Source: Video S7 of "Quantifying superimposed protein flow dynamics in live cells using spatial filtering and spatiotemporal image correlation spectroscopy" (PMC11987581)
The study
The authors filter live-cell fluorescence movies at different spatial scales, then use spatiotemporal image correlation spectroscopy (STICS) to compute local maps of flow direction and speed.

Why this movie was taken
It shows STICS on the Gaussian-filtered series (sigma 7 pixels), which blurs small structures. Cells are immortalised human umbilical vein endothelial cells stably expressing mRuby3-MYL9 (grey), a myosin regulatory light chain reporting nonmuscle myosin II; no drug treatment is described. Widefield imaging, one frame per 15 s. After a title card, a single panel shows the myosin images (original, unfiltered ones according to the matching figure) with arrows for the computed vectors. Arrow colour probably follows speed, but no key is given; reference arrow 0.1 µm/min. Each vector uses a 32-pixel (about 6.86 µm) region and 5 frames; the window advances one frame at a time (K, window number; F, frames used; T, time). Scale bar 5 µm.

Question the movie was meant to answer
In which directions and how fast does the blurred myosin signal move, and how does this vary across the cell and over time?

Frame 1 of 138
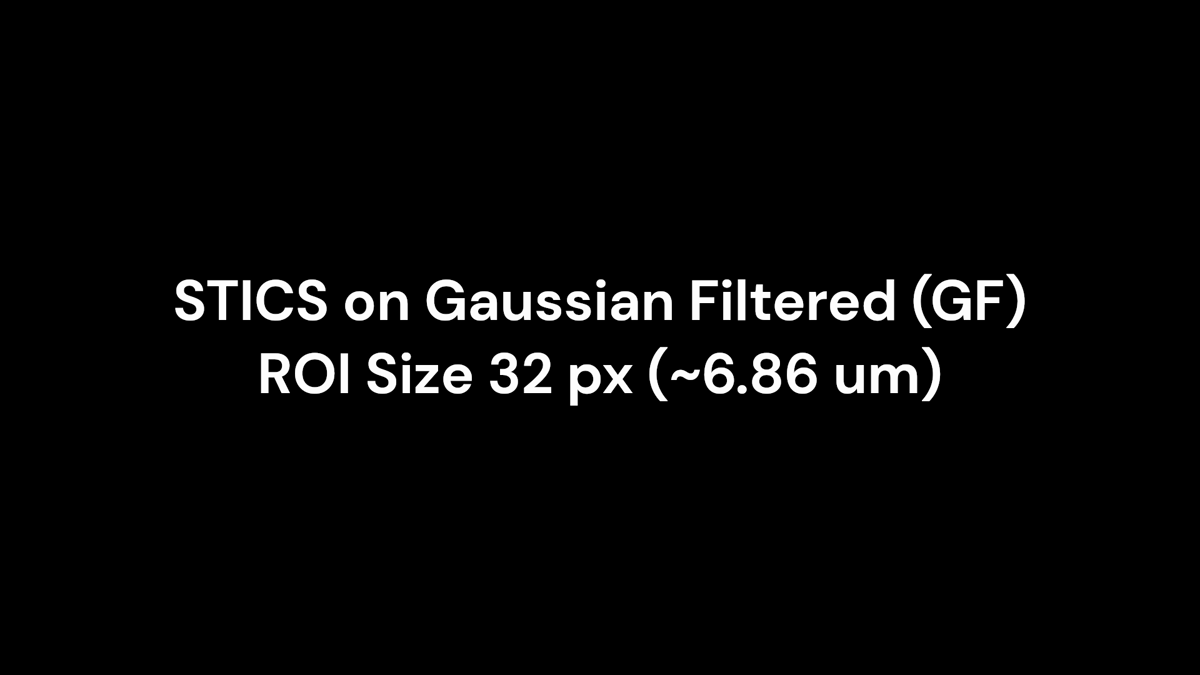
Endothelial cells line blood vessels, and they hold their shape, grip the matrix and pull on neighbours through a contractile network of actin and nonmuscle myosin II. Here, immortalised umbilical vein cells carry mRuby3-MYL9, a tagged regulatory light chain that sits on the neck of the myosin heavy chain, so its signal reports where myosin II is, though not whether it is phosphorylated and active. In other work on adherent cells, myosin II assembles into short bipolar filaments that slide antiparallel actin, align into stacks and stress fibres, and drift inward with actin retrograde flow from the cell edge. Myosin signal can therefore move in several ways at once: individual clusters travel through the network, while the network itself, or the whole cell body, shifts more slowly.

The experiment asks about that slower, broader component. Blurring suppresses individual clusters, and correlation over roughly 6.86 µm regions and five frames, spanning about a minute, gives the average drift of larger myosin-rich areas. Gradual assembly or loss of myosin on one side of a region could also mimic transport.

No cell is visible yet, only the title card naming the analysis, so the initial myosin organisation and flow remain unknown.

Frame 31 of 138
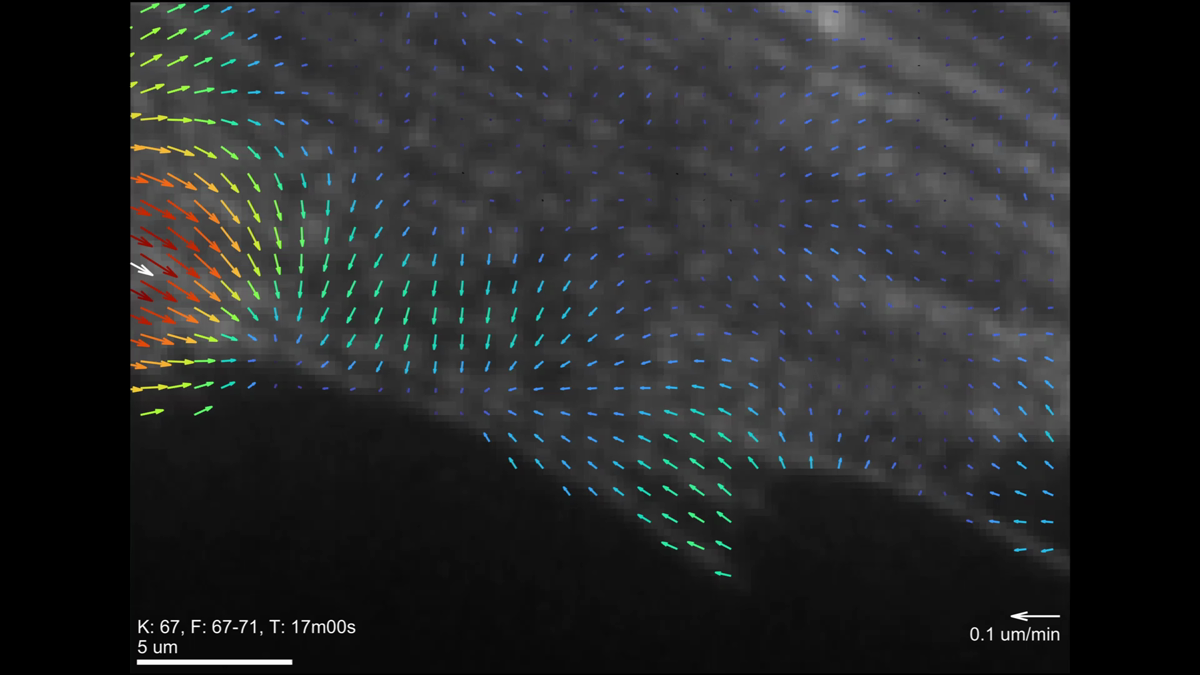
The endothelial cell's myosin network does not appear to move as one sheet at 17 min. The dimmer, mottled myosin nearer the free edge carries the fastest vectors: on one flank the blurred signal drifts at up to about 0.09 µm/min toward the margin and along it, while at the pointed protrusion between two concave edge arcs it moves back into the cell at about 0.04 µm/min, so the two streams meet behind the margin.

The inward part fits retrograde flow or slow retraction of the protrusion. The edgeward part does not fit simple retrograde flow; the margin may be protruding there, or local myosin assembly could mimic transport, and the fastest vectors touch the image border, where blurring is less reliable.

Thick, parallel myosin bundles, probably stress fibres, cross the interior with only tiny vectors. They are about 1.6 µm apart, close to the width of the blur, which nearly erases them, so the small vectors do not show that adhesions hold the bundles still. With no earlier view of the cell, any change over time is still unknown.

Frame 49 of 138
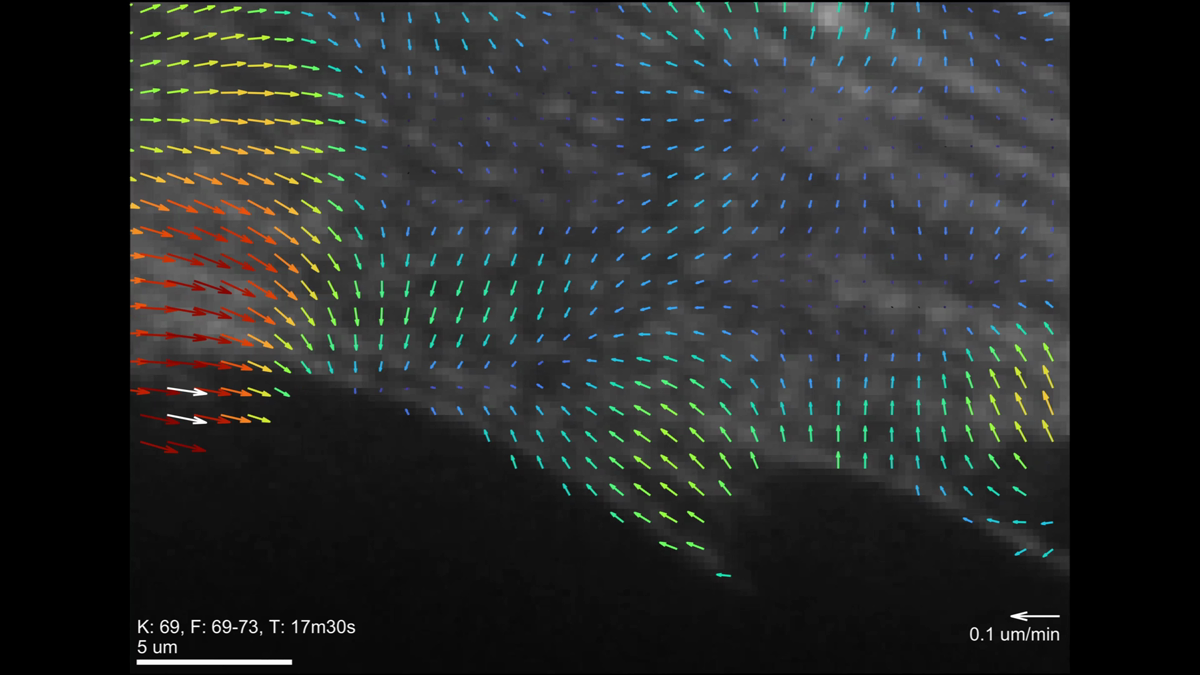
The cell's contractile interior is sliding inward, sideways to its own bundles. Over these 30 s the thick bundles shift about 0.06 µm and the mottled myosin between them and the flank about 0.1 µm, roughly 0.1–0.2 µm/min, although their vectors stay tiny because the blur nearly erases the bundles. In cultured HUVEC, actin fibres drift toward the cell centre at about 0.1 µm/min [PMC4320108], so inward pull by myosin II is the likely cause.

The same pull probably reaches the edge. Inward vectors spread from the protrusion along the neighbouring concave arc, where they lengthen about twofold to threefold near its far part, and the arc itself retreats about 0.1 µm, several times faster than those vectors say.

On the opposite flank the fast stream widens and turns more parallel to the margin. Myosin there brightens by about 6% and a faint lobe begins to spread beyond the margin, so local accumulation and protrusion could account for much of that apparent flow. The two windows share three of five frames, so the true change may be more abrupt than it looks.

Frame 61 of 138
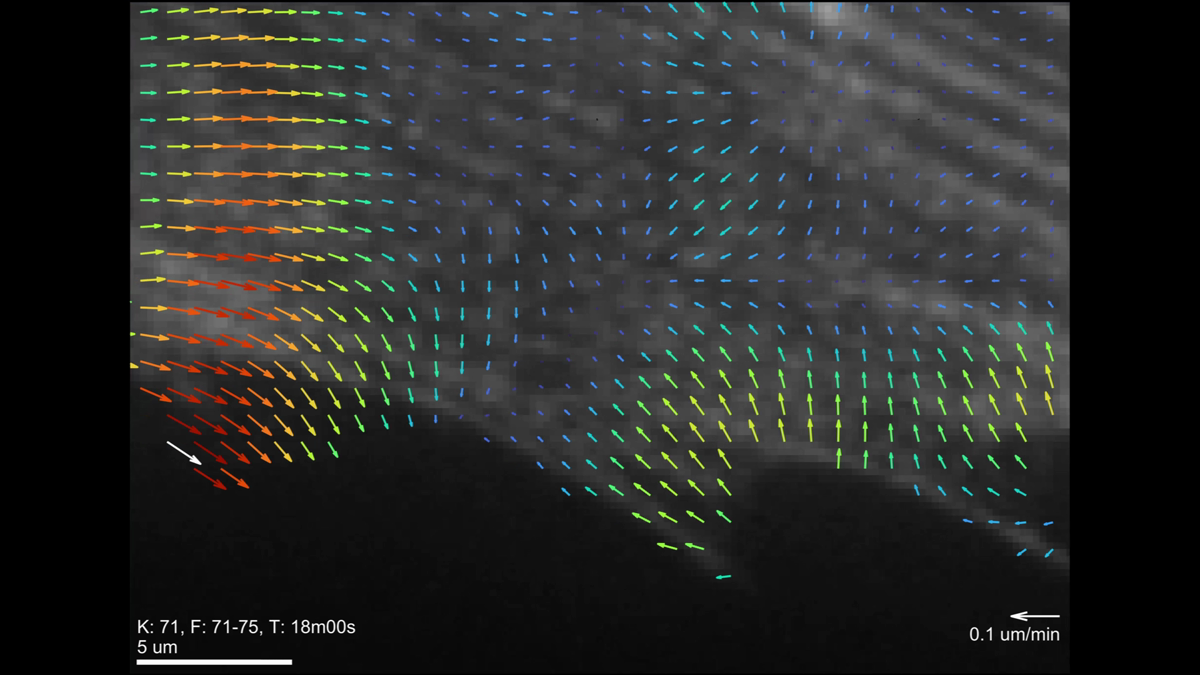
The cell pulls its interior inward faster while one flank starts to protrude. The thick bundles move sideways by about 0.13 µm in 30 s and the mottled interior by a little more, near 0.3 µm/min. The cell's outer margin between flank and protrusion runs parallel to these bundles yet moves only about 0.05 µm, so a shift of the whole sample cannot explain the motion.

The edge follows this pull. The blurred signal now moves inward as a more continuous band through the protrusion and the concave arc, the arc retreats about 0.1 µm, and the inner side of the protrusion withdraws by roughly 0.3–0.5 µm. This fits contraction shared through a connected cortical network.

On the opposite flank, a dim lobe pushes out beyond the original margin by about 0.4–0.9 µm, nearly doubling its area to about 5.6 µm². Its low myosin signal fits a lamellipodium or ruffle. Edgeward vectors swing toward this lobe, and the boundary with the inward stream moves a few micrometres, far faster than the vectors, so the pattern follows changing brightness more than carried myosin.

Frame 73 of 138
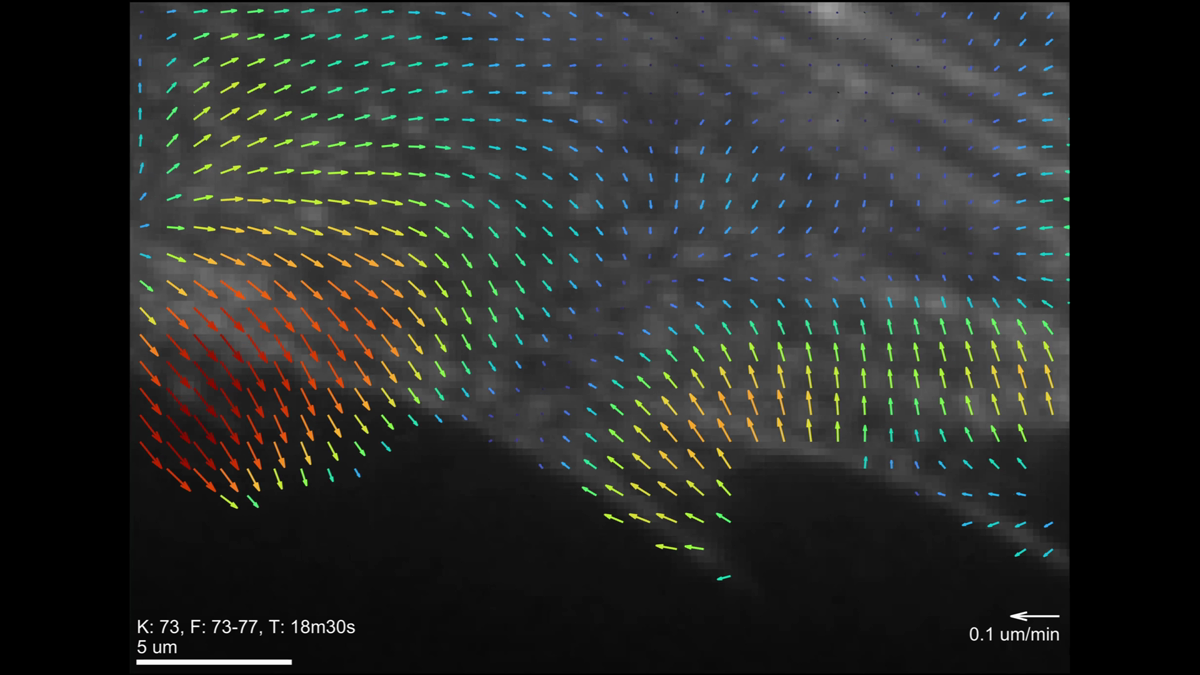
The cell's flank keeps extending its dim lobe, and the blurred myosin stream splits as it does. Over 30 s the lobe grows from about 5.6 to 7.4 µm² and brightens, while the myosin-rich patch behind it dims by about 5%. Near the margin, vectors swing steeply outward and keep a speed of nearly 0.1 µm/min, whereas deeper in they slow and tilt away from the edge. The individual bright spots of the patch shift only about 0.1–0.2 µm, mostly along the margin and slightly inward. The outward vectors, many lying over the lobe, therefore more likely report signal appearing in the lobe and fading in the patch than a network being carried outward.

Elsewhere contraction continues. Vectors at the base of the protrusion and the adjoining edge quicken modestly, the concave arc retreats another 0.1 µm, and the protrusion narrows by about 0.2–0.3 µm on its inner side. The thick bundles still slide inward, by about 0.06 µm, so this movement is not confined to the peripheral network.

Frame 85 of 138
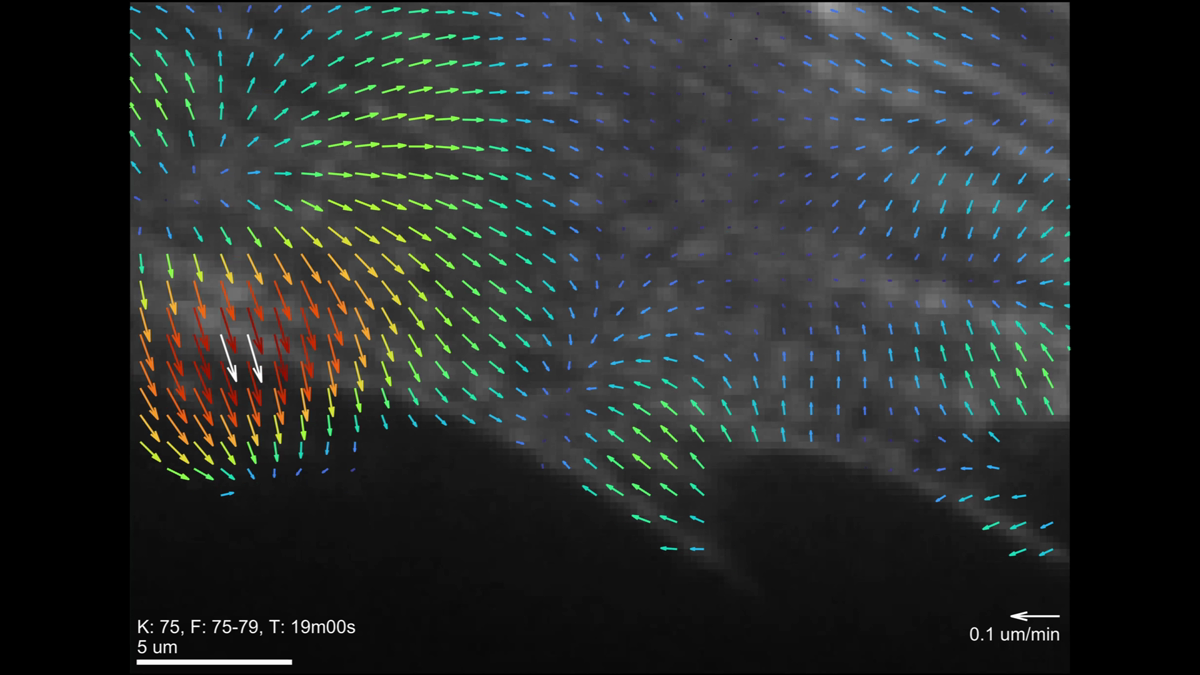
The cell's flank lobe advances again, and the blurred signal now spreads in both directions from an interior zone of almost no drift. The lobe grows from about 7.4 to 9.6 µm² in 30 s and its front moves out by roughly 0.4–1 µm at several points, while the bright patch behind loses about 7% of its signal. Vectors between them head more directly toward the margin, peaking at about 0.1 µm/min. The patch's spots do not travel outward; they stay within about 0.2 µm, so protrusion and local loss of myosin probably drive much of this divergence. The lobe's faint signal could come from its volume rather than filaments.

Inward vectors weaken slightly at the protrusion and more strongly along the adjoining edge, yet the concave arc still retreats about 0.1 µm and the thick bundles slide inward another 0.1 µm. Contraction therefore continues at this moment, even though the blurred flow suggests it is fading. Slow vectors directed along the thick bundles also spread across part of them, without capturing that sideways motion.

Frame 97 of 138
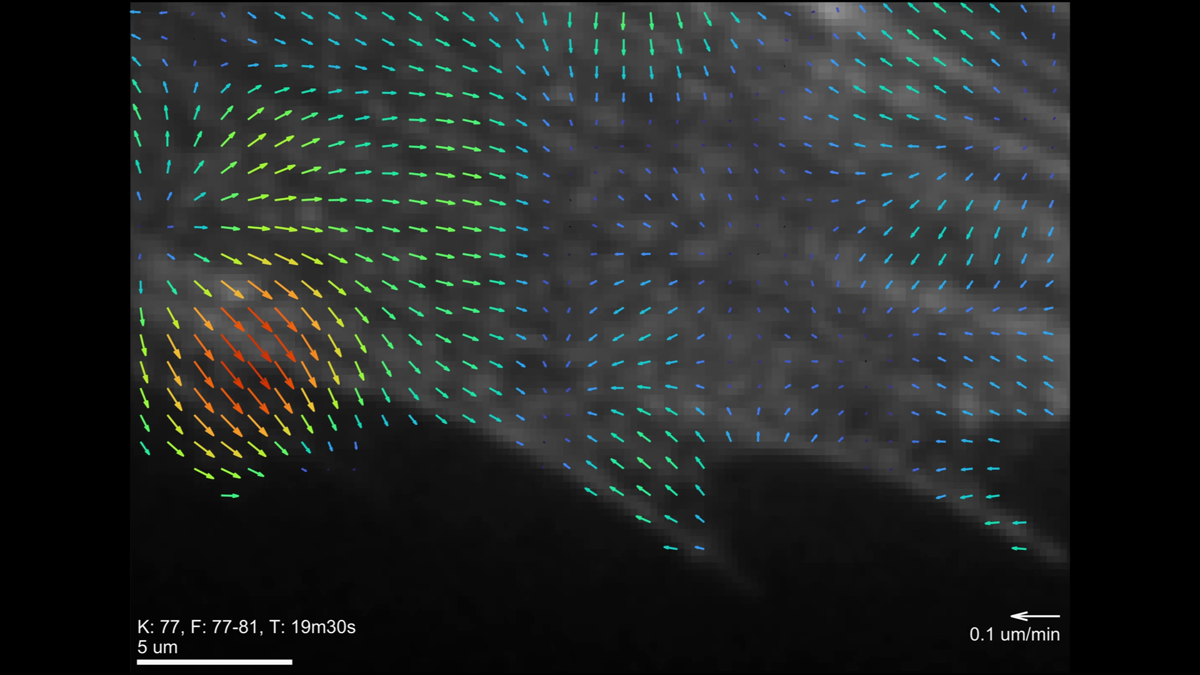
The cell's inward slide comes to a stop. After moving together for about two minutes, the thick bundles and the mottled interior stay within about 0.05 µm over these 30 s, and the concave arc stops retreating and eases outward by up to 0.1 µm. Along that edge the inward vectors collapse within the first 15 s, while those in the protrusion keep their speed and weaken only afterward. A coordinated contraction that ends, or becomes balanced by adhesions and membrane tension, fits this well. In other work, immortalised HUVEC show cycles of protrusion and retraction on a timescale of minutes [PMC11378911].

The flank does not stop with it: the dim lobe still grows, from about 9.6 to 12.2 µm², mostly by filling and broadening. The stream there slows from about 0.1 to 0.07 µm/min and swings back toward the protrusion, and the bright patch dims a further 5% while holding its place.

Vectors over part of the thick bundles run along their length at about 0.025 µm/min, too slight to call sliding. A new edgeward drift also builds in the interior, but it touches the image border.

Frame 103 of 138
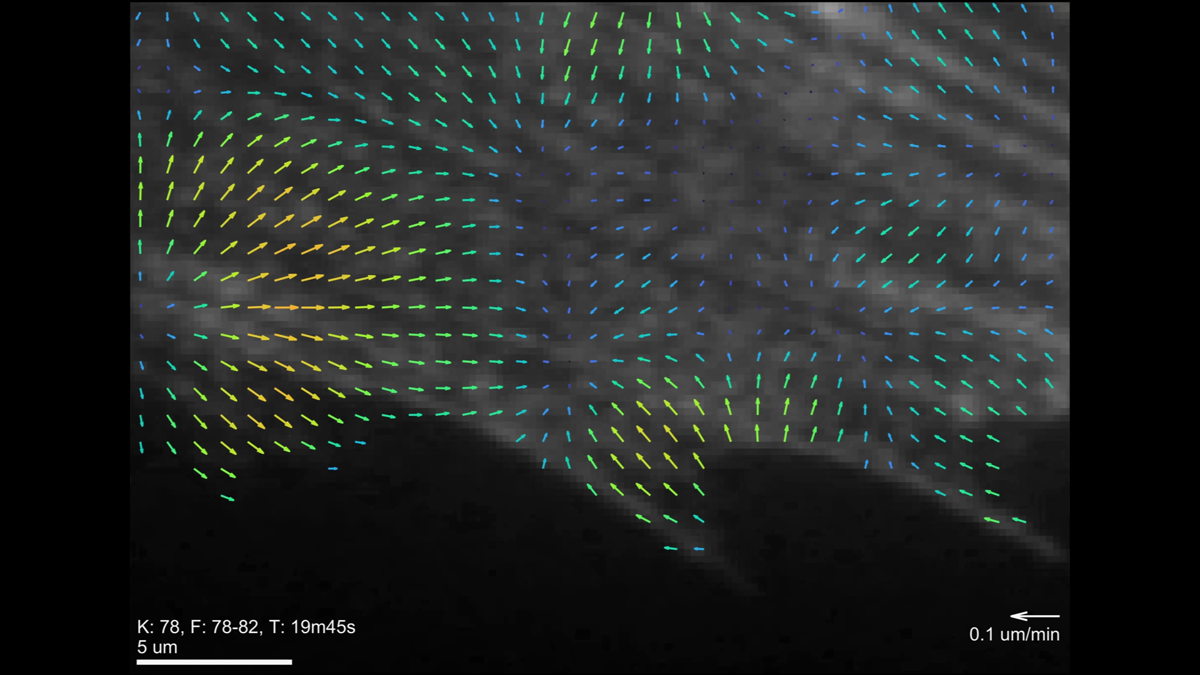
The cell's blurred myosin signal turns inward again along the margin within one window step, 15 s, but its structures do not visibly move. Along the concave edge beside the protrusion, inward vectors rise by about 60% and point straight into the cell, and the protrusion's fastest ones reach about 0.045 µm/min. Yet the concave arc and most of the thick bundles keep their places. Renewed tension that has not yet moved the edge could look this way, but so could an unsteady estimate: consecutive windows share four of five frames, and this turn shows how strongly one frame can weigh.

On the flank, the dim lobe has stopped growing, at about 12 µm², and the bright patch behind it stays in place but dims by about 5%. The stream slows from about 0.07 to 0.05 µm/min, and its core turns from edgeward to nearly parallel with the margin, as expected if the outward spread of signal has ended. Signal deeper in fans further inward. The interior stream still runs edgeward, and the steady bundles argue against a shift of the whole sample.

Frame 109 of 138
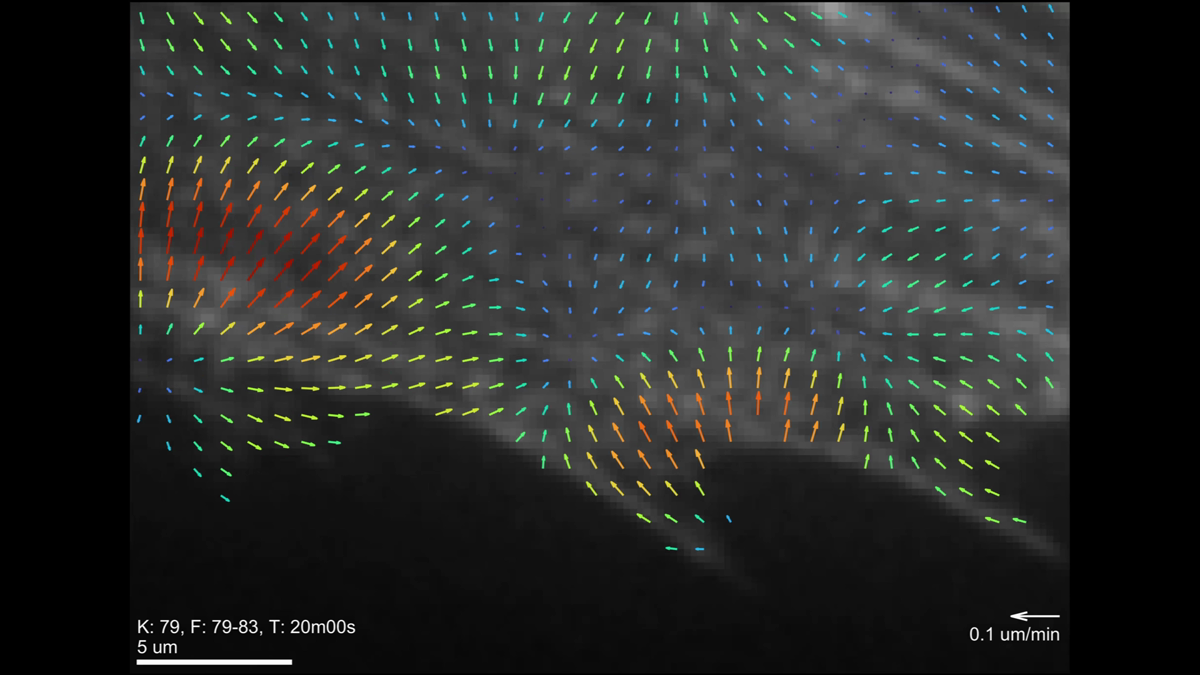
The cell's flank switches from outward to inward apparent flow as its lobe stops growing. Within one window step, 15 s, the stream's core swings from parallel with the margin to pointing into the cell, and its fastest part quickens from about 0.05 to 0.06 µm/min. The dim lobe is at about 11.7 µm², slightly below its peak, and its front no longer advances. A protrusion turning toward retraction would reverse the blurred signal in this way, without the myosin behind it changing course.

The myosin patch supports that reading: its brightest spots barely move, and neither it nor the dim signal near the margin loses brightness. The zone of divergence shifts nearly 2 µm toward the margin, much too far for drift.

The protrusion and neighbouring concave edge speed up modestly without reversing direction, and the arc edges inward by about 0.06 µm, so a small renewed pull there is possible. The edgeward interior stream persists, leaving a slow zone between the two. The thick bundles stay almost still in position, so any new pull is weak or confined to the periphery.

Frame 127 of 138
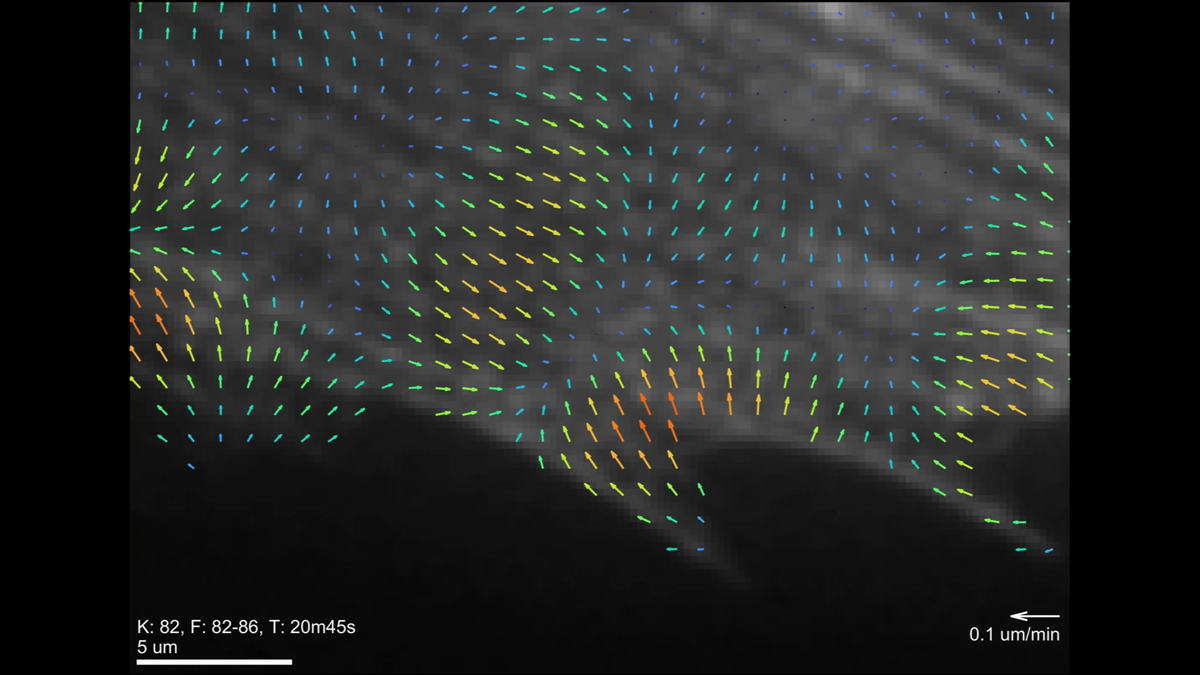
The cell withdraws its flank lobe, and the blurred peripheral flow breaks into separate local streams. Over 45 s the lobe shrinks from about 11.7 to 9.9 µm². Flank vectors first hold near 0.06 µm/min while turning away from the protrusion, then slow and shrink toward the image border. This direction fits retraction of the lobe together with dimming of the margin. In other work on immortalised HUVEC, Rho is inactive in protrusions and active in retractions, with myosin II arriving later [PMC11378911]; no myosin build-up is clear here.

The bright patch does not jump inward. Its two main spots persist and shift by about 0.2 µm, but the one nearer the margin dims more, which leaves the deeper one brighter.

Over the last 30 s a stream grows beside the flank, at about 0.04 µm/min, toward the base of the protrusion, where inward flow persists at about 0.05 µm/min. The interior's edgeward stream fades. Vectors weaken along the concave edge, although the arc still retreats slightly, and quicken at the farther edge. The thick bundles keep their position to within about 0.05 µm, with tension now apparently balanced.

